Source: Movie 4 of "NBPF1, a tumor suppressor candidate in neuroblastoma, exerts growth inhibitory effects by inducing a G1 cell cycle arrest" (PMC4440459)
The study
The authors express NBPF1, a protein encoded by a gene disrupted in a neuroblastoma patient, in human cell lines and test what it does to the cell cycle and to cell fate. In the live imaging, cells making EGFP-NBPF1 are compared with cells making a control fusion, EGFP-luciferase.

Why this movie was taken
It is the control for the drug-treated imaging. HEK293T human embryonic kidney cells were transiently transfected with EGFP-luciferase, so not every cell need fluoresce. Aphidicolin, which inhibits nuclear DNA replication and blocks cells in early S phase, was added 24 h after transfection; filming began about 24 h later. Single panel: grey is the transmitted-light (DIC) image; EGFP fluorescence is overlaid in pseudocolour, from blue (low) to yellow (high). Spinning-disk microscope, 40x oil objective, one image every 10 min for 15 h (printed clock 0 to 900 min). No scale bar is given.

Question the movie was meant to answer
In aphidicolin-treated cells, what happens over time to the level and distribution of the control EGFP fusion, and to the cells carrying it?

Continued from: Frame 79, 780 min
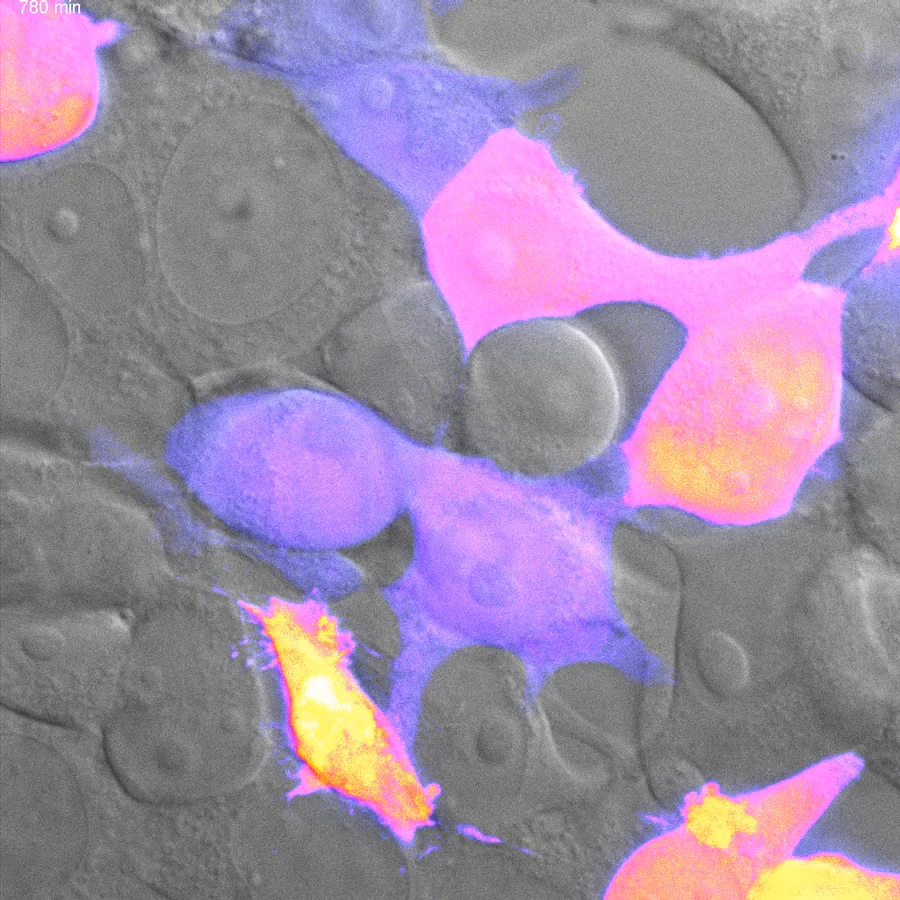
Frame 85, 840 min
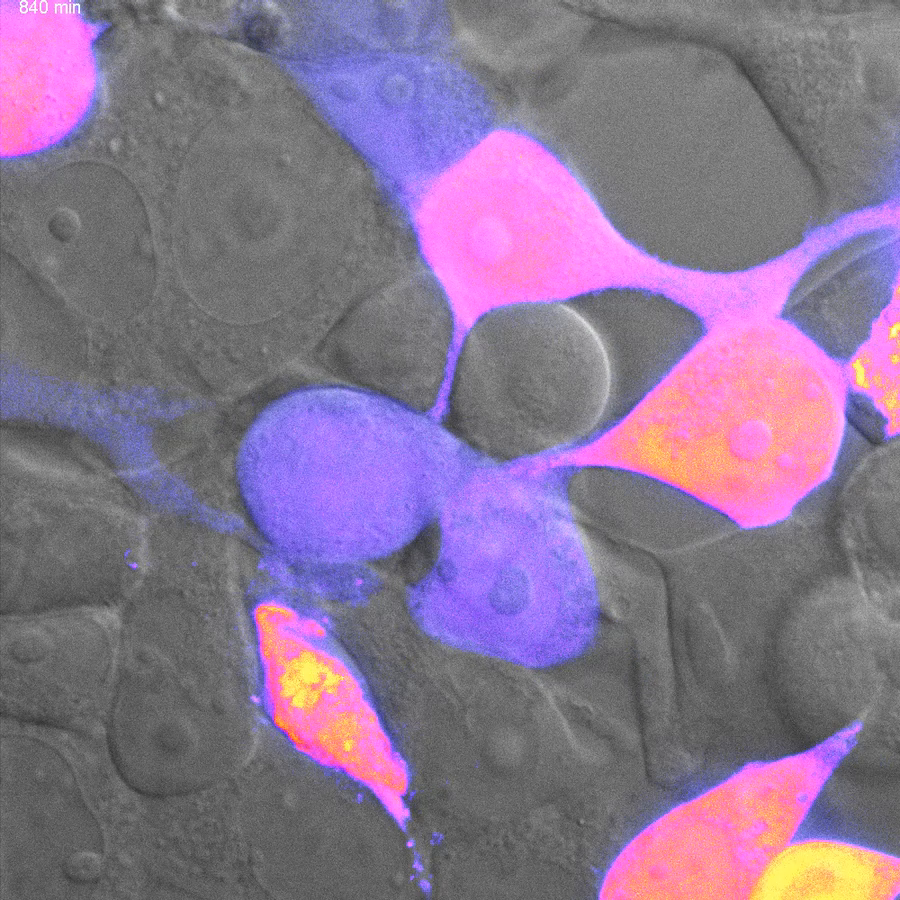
The pair's left-hand cell truly draws in during this interval. From 780 to 820 min, before focus apparently rises at 830 min, its outer margin recedes steadily and its oval body becomes nearly round. Its nucleolus, plain at 770 min, is no longer clear from 790 min. Adhesion release and cortical contraction probably drive the rounding; stress or mitotic entry remains possible, though aphidicolin makes mitosis less likely.

Meanwhile the upper expresser lengthens a thread beside the enclosed unlabelled cell to the pair, and the strong expresser's inner corner tapers into a process toward the right-hand cell. Both begin before the focus jump, so after losing its foot the strong expresser renews contact elsewhere. The right-hand cell's lost arms follow focus.

The lower expresser remains contracted and sheds beads along its trailing thread, favouring injury without proving apoptosis. Its EGFP-luciferase already eases down before the jump, perhaps through shedding or a leaking membrane; the abrupt drop at 830 min follows focus. The bottom expresser's knobbly body vanishes in the higher plane, so it probably lies low. The very bright cell beside it now shows a smooth oval nucleus, so it appears to be alive in interphase. EGFP-luciferase shows no clear accumulation, and I see no division.

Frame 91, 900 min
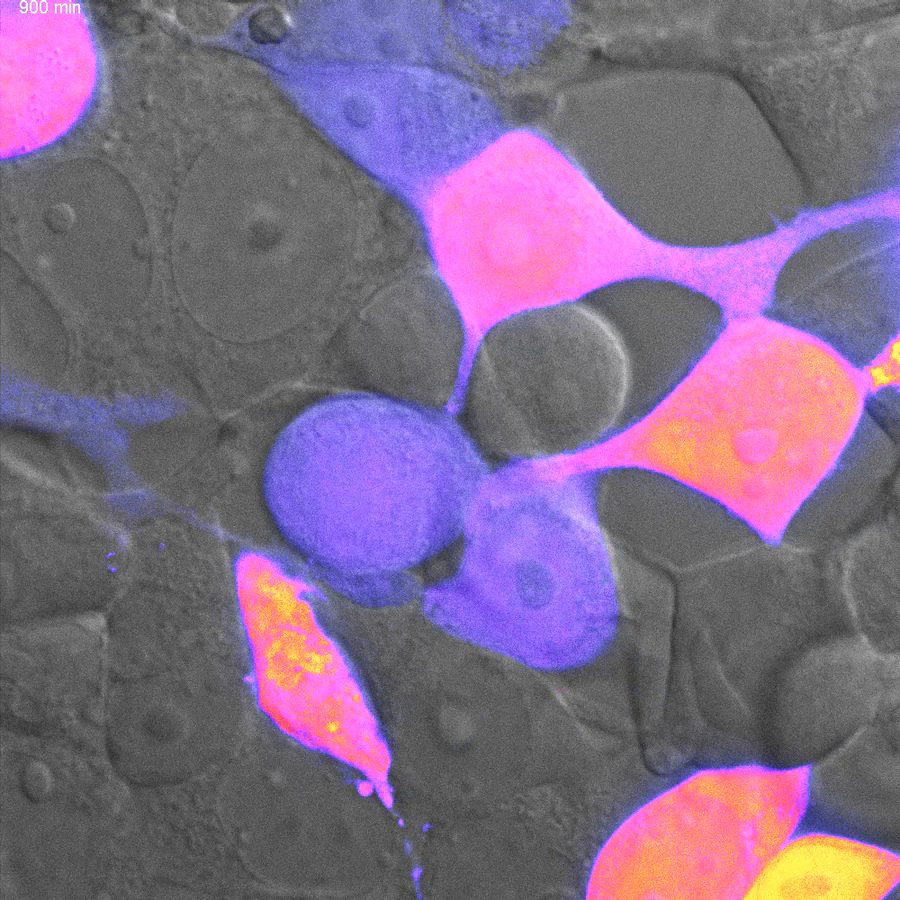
The pair's left-hand cell completes its rounding while its neighbours stay in interphase. It becomes almost spherical and remains so as focus apparently drops at 860 min and rises by 900 min, so this is a real shape change, probably cortical contraction after adhesion release. It shows no chromosome-shaped EGFP gap, nucleolus or cleavage over about 80 min of roundness. In the paper's drug-free film, a rounded EGFP-luciferase cell shows a chromosome-plate gap and divides in about that time, so stress-related detachment is likelier here than mitosis, though unproven.

The bottom expresser's arm frays at 860-870 min and has become a blunt corner by 900 min, a true retraction in a plane similar to 840 min. Its bright knob recurs only in the low planes.

The lower expresser stays contracted, with small blebs and a beaded trail, and its EGFP-luciferase keeps falling across similar low planes at 860-890 min, more than in its neighbours, as if fusion were leaking or being shed. Deep inside it, a bright patch looks like a smooth ball by 870-890 min, perhaps a compacted nucleus or aggregated fusion; this favours dying but does not prove apoptosis.

At similar focus, EGFP-luciferase is little changed in the other main expressers. Over the 15 h, I see no division and no sustained reporter accumulation; most expressers survive.

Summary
These HEK293T cells carry a soluble fusion, EGFP-luciferase, under aphidicolin. The drug blocks DNA copying but leaves actin, adhesion and protein synthesis free to run. At 0 min they form a mostly flat sheet of interphase cells with unequal reporter levels. For about 10 h they trade contacts without dividing. Most notably, the strong expresser's club-ended process releases by 310 min, and that cell spreads toward the enclosed unlabelled cell from about 600 min. Focus jumps (for example 350, 470, 510 and 660 min) separate a basal layer of low processes and sloping lobes from domed cell bodies and mimic many shape changes. A cell-free gap opens beside the upper expresser from about 430 min.

Later, stress and contraction prevail. The lower expresser's nucleus loses its exclusion of the fusion between about 500 and 580 min; the cell shrinks slowly, collapses to a bright spindle at 700-710 min, and sheds beads and small blebs by 900 min, so it is probably dying. An unlabelled cell at the upper edge bubbles, swells and probably dies at 570-660 min. The strong expresser loses its foot by 760 min, then makes another contact by 840 min. The enclosed unlabelled cell is nearly spherical by 780 min, and the pair's left-hand cell rounds between 780 and 900 min. Adhesion loss and actomyosin contraction probably drive the rounding. The other main expressers remain spread or domed, with visible nuclei.

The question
The movie answers this partly. EGFP-luciferase shows no sustained rise and forms no widespread aggregates; it stays diffuse. Allowing for the transmitted-light background, which jumps at 10 and 710 min, the upper and strong expressers and the pair are roughly 20-40% dimmer at 860 than at 120 min in similar basal planes. The loss is gradual and shared, so bleaching, focus or turnover could explain it. A cropped cell at the upper edge brightens by about a third from 340 to 590 min, then falls back. The lower expresser's late brightening mostly reflects concentration and fades again after 720 min.

Most expressers survive, one is probably dying (700-900 min) and one rounds (by 820-900 min). I see no division, though edge cells are cropped. In the paper's drug-free film of the same fusion, cells round and divide repeatedly, and in its aphidicolin film EGFP-NBPF1 brightens and gathers into bright clumps. The contrast is suggestive, but few cells, saturation and focus shifts limit quantification.

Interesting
1. EGFP-luciferase is depleted from the lower expresser's nucleus up to 500 min, at about 0.6-0.7 of its cytoplasm, but nearly even across several other nuclei. Nuclear entry may depend on fusion integrity, pore transport or the cell's recent history. I am fairly confident of the difference, not its cause. Confocal stacks, nuclear-pore FRAP and blots for cleaved EGFP would test it.

2. That nucleus starts to fill between 500 and 580 min, about two hours before the cell collapses, while neighbours' levels stay flat. The nuclear barrier may fail early in death; in other work, proteins of about 100 kDa can enter nuclei before caspases act (PMC7184752). Thickening above and below the nucleus could contribute. Confidence is moderate. A nuclear-import reporter with a caspase sensor and annexin V would give the order.

3. Smooth, cell-free gaps and concave edges become prominent (490, 660, 900 min), and two neighbouring cells round. Prolonged arrest or imaging may weaken adhesion. I am fairly confident of the retraction, not its cause. Unilluminated controls, paxillin imaging and blebbistatin would test this; a histone marker would distinguish mitotic rounding.

